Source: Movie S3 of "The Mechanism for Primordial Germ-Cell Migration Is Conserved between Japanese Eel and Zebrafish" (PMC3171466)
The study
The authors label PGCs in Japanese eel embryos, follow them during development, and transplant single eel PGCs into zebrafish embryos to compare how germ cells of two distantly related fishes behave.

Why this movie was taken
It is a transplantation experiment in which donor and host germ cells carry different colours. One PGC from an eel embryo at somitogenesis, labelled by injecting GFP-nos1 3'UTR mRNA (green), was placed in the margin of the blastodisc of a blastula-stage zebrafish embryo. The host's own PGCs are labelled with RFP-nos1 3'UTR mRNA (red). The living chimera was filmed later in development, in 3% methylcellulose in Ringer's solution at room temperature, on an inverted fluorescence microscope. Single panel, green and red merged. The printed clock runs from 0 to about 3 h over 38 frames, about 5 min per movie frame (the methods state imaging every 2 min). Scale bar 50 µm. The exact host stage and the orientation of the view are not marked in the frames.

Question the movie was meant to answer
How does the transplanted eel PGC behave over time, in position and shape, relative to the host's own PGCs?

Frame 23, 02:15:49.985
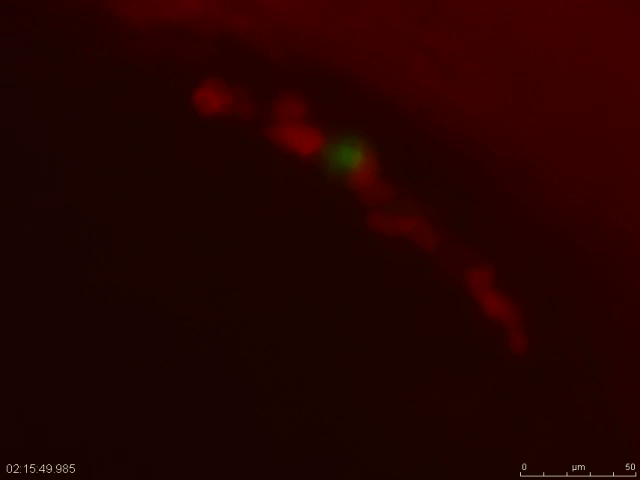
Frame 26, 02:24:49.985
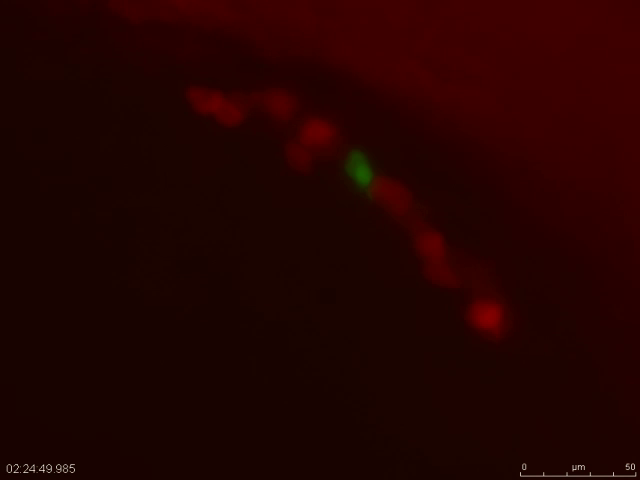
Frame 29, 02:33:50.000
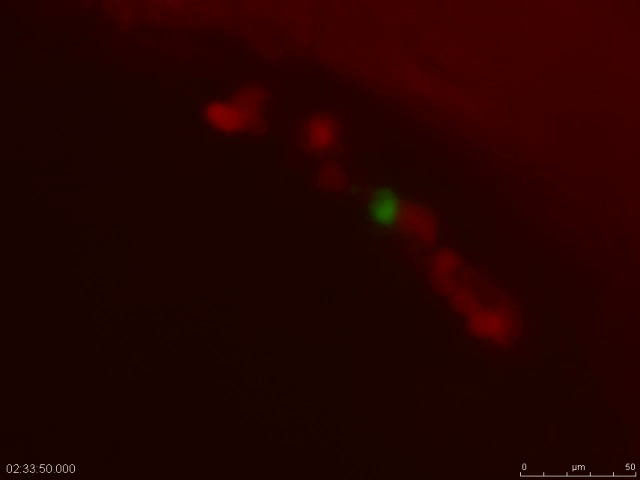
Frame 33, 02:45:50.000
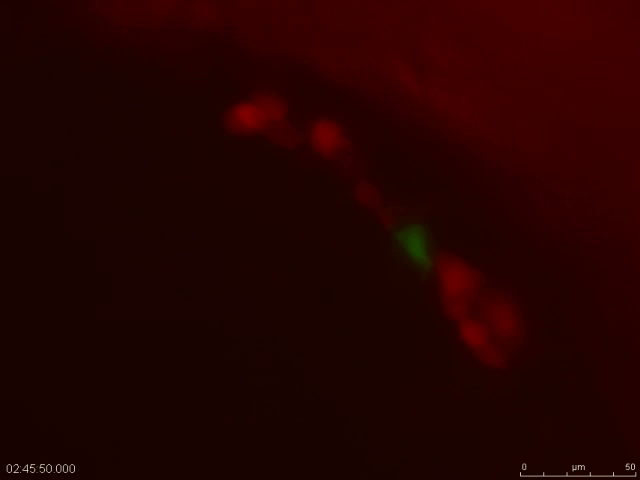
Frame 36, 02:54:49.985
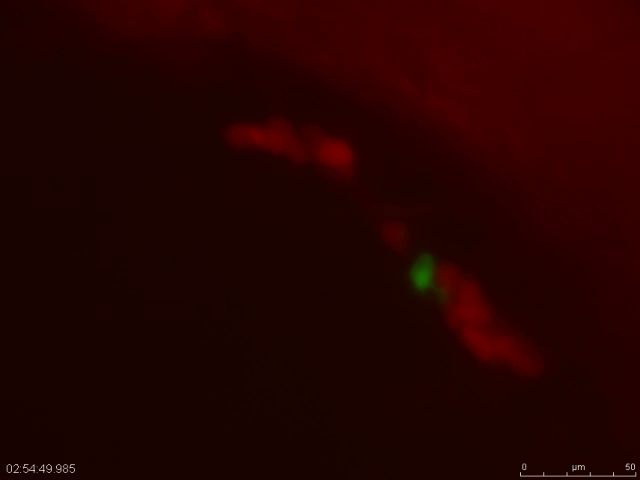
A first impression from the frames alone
GFP-positive speck from the eel PGC lies in front of a following host PGC. Seen: a small GFP speck lags behind the eel cell for about 6 min. It lies between the eel cell and the dim host follower, only a few µm beyond the host's leading side, and advances a few µm as the host extends toward it. It is then lost from view. Known: migrating cells can leave retraction fibres with beaded tips or migrasomes, and beaded strands trail an eel PGC in the companion movie. Inference: the bead could be the tip of a fibre that the follower touches, a deposit marking a path, or eel material about to be taken up by a host cell. The earlier notes discussed fibre versus fragment but not the speck's position at the host front.

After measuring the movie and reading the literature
Brief bead behind a transplanted eel germ cell
For about six minutes, one tiny green bead lies behind a transplanted eel germ cell and in front of a zebrafish germ cell; it is probably material on, or left by, one of the eel cell's known thin processes, and neither contact with nor uptake by the zebrafish cell is seen.

What cannot be tested comes first. There is no membrane label, no depth and a 3-min interval, so whether a thread joins the bead to the eel cell, and whether the host touches it, cannot be decided. This is one event in one chimera.

What is seen is sound. In 3 of 38 frames a green bead, 16-20 grey levels over 4, lies behind the eel germ cell and before a dim zebrafish germ cell. It is 5-9 um from the eel cell and 4-8 um from the host's front, with a gap in all three frames.

Its motion is mixed. In the first step the bead lags the eel cell (about 2.9 against 6.8 um) and the host closes on it, as the first reader said. In the second the bead moves 3.8 um, the host front about 2.2 um, and the bead nears the eel cell. Neither 'follows the eel cell' nor 'host extends toward it' holds for both steps. The background shifts half a pixel or less.

By frame 31 the bead is gone. In frames 31-34 no green spot is found in the follower (0 of 4), although an added one is recovered. A weaker green response beside the follower in frame 36 and a one-frame spot over another host in frame 25 stop this being a clean negative; weak green under red is poorly kept in this merge.

The eel cell shows thin process tips in nine other frames. In Movie S2 three beads can be followed: one, on a process about 15 um long, shortens and fades in about 5 min; two stay behind, one for about 48 min. Both outcomes are thus normal for an eel cell. Movie S1, with no zebrafish host at all, has a faint speck near an eel pair in 9 of 76 frames. A speck therefore needs no zebrafish follower.

The best account is material on or left by a trailing process (inferred, about 80%): drawn back about 50%, detached about 30%. Separation from the cell in 2 of 3 frames and the two lasting S2 deposits lowered my first estimate for retraction. Uptake or guidance of the host is about 5%.

The paper reports filopodium-like processes in text, Figure 3A and Table 3, and Figure 3B shows no bead. Zebrafish germ-cell filopodia can drag a spot back to the cell, and beaded retraction fibres are well known. What remains new is one unmarked bead and its position, which is expected when cells travel in single file.

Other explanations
1. Detached fragment or migrasome-like deposit: about 0.3. For: separate from the cell in 2 of 3 frames; 2 of 3 S2 beads were left behind. Against: it moves about 6.7 um forward in 6 min with little background shift, and it is lost by frame 31. Migrasome identity is untested.
2. Uptake by the following host PGC: about 0.05. For: by frame 31 the host tip (358,192) reaches the bead's last position (360,196); in frame 25 a faint green spot lies over another, leading host cell, though in 1 frame of 38 and near the compression limit. Against: in frames 31-34, 0 of 4 show a green spot in the follower (maximum 1.23; an added spot of amplitude 12 gives about 5.9). Weak green under red is suppressed in this merge, and defocus or dimming is untested. In frames 35-36 red-region responses rise to 1.9 and 3.2 at (402,232), next to the follower; the search area is approximate there, so this is unresolved and not in favour of a clean negative.
3. Host contact with a fibre, or a marked path: about 0.05, overlapping the above. 0 of 3 frames resolve contact; there is no test of following. Specks without a zebrafish follower in view occur in S1 and S2.
4. Noise, compression or unrelated debris: about 0.05. Three consecutive frames; red at the bead matches its surround. The S1 speck may be debris, so debris is not fully excluded here.

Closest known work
Nearest: PMC3171466 (opened): same cells, filopodium-like processes reported. Left as new: only one unmarked bead and its place before a host PGC.
PMC4397908 (opened, passages): zebrafish PGC filopodia; rear ones average 4.3 um and 51 s; one about 12 um long dragged a Cxcl12 focus back to the cell body. Same: thin PGC process with a returning spot. Differs: zebrafish cell, ligand spot, seconds.
PMC10698254 (opened, passages): migrasomes on retraction fibres; zebrafish gastrula migrasomes attract cells via Cxcl12; trail-like guidance in chick angiogenesis. Differs: not PGCs, and identified by markers absent here.
PMC9023195 (abstract only): released migrasomes can be taken up by neighbours.
PMC9536838 (opened, passages): C. elegans PGC lobes cannibalised by endoderm; lobes, somatic eater.
PMC3914811 (opened, passages): sturgeon PGC in goldfish with RFP-labelled host PGCs; protrusions, no bead in passages read.
PMC8260996 (opened, passages): zebrafish PGC review; no shed fragments in passages read.

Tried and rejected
First bead-to-eel distance was wrong because timestamp text was taken as the brightest green object; redone with text masked. Phase correlation in a check gave zero shift; redone with high-pass filtering and an injected shift. Earlier claim that the bead keeps pace with the eel cell dropped: true in 1 of 2 steps. Earlier statement that Movie S1 shows no speck (8 frames, low gain) dropped after searching all 76 frames: a faint one is there. The 45 S1 frames with a hit are mostly text and scale-bar edges; only 9 are the speck near the cells. A red host process reaching the bead was sought and not resolved. Three searches for PGC fragments, uptake or PGC-PGC following gave no direct report in fish.

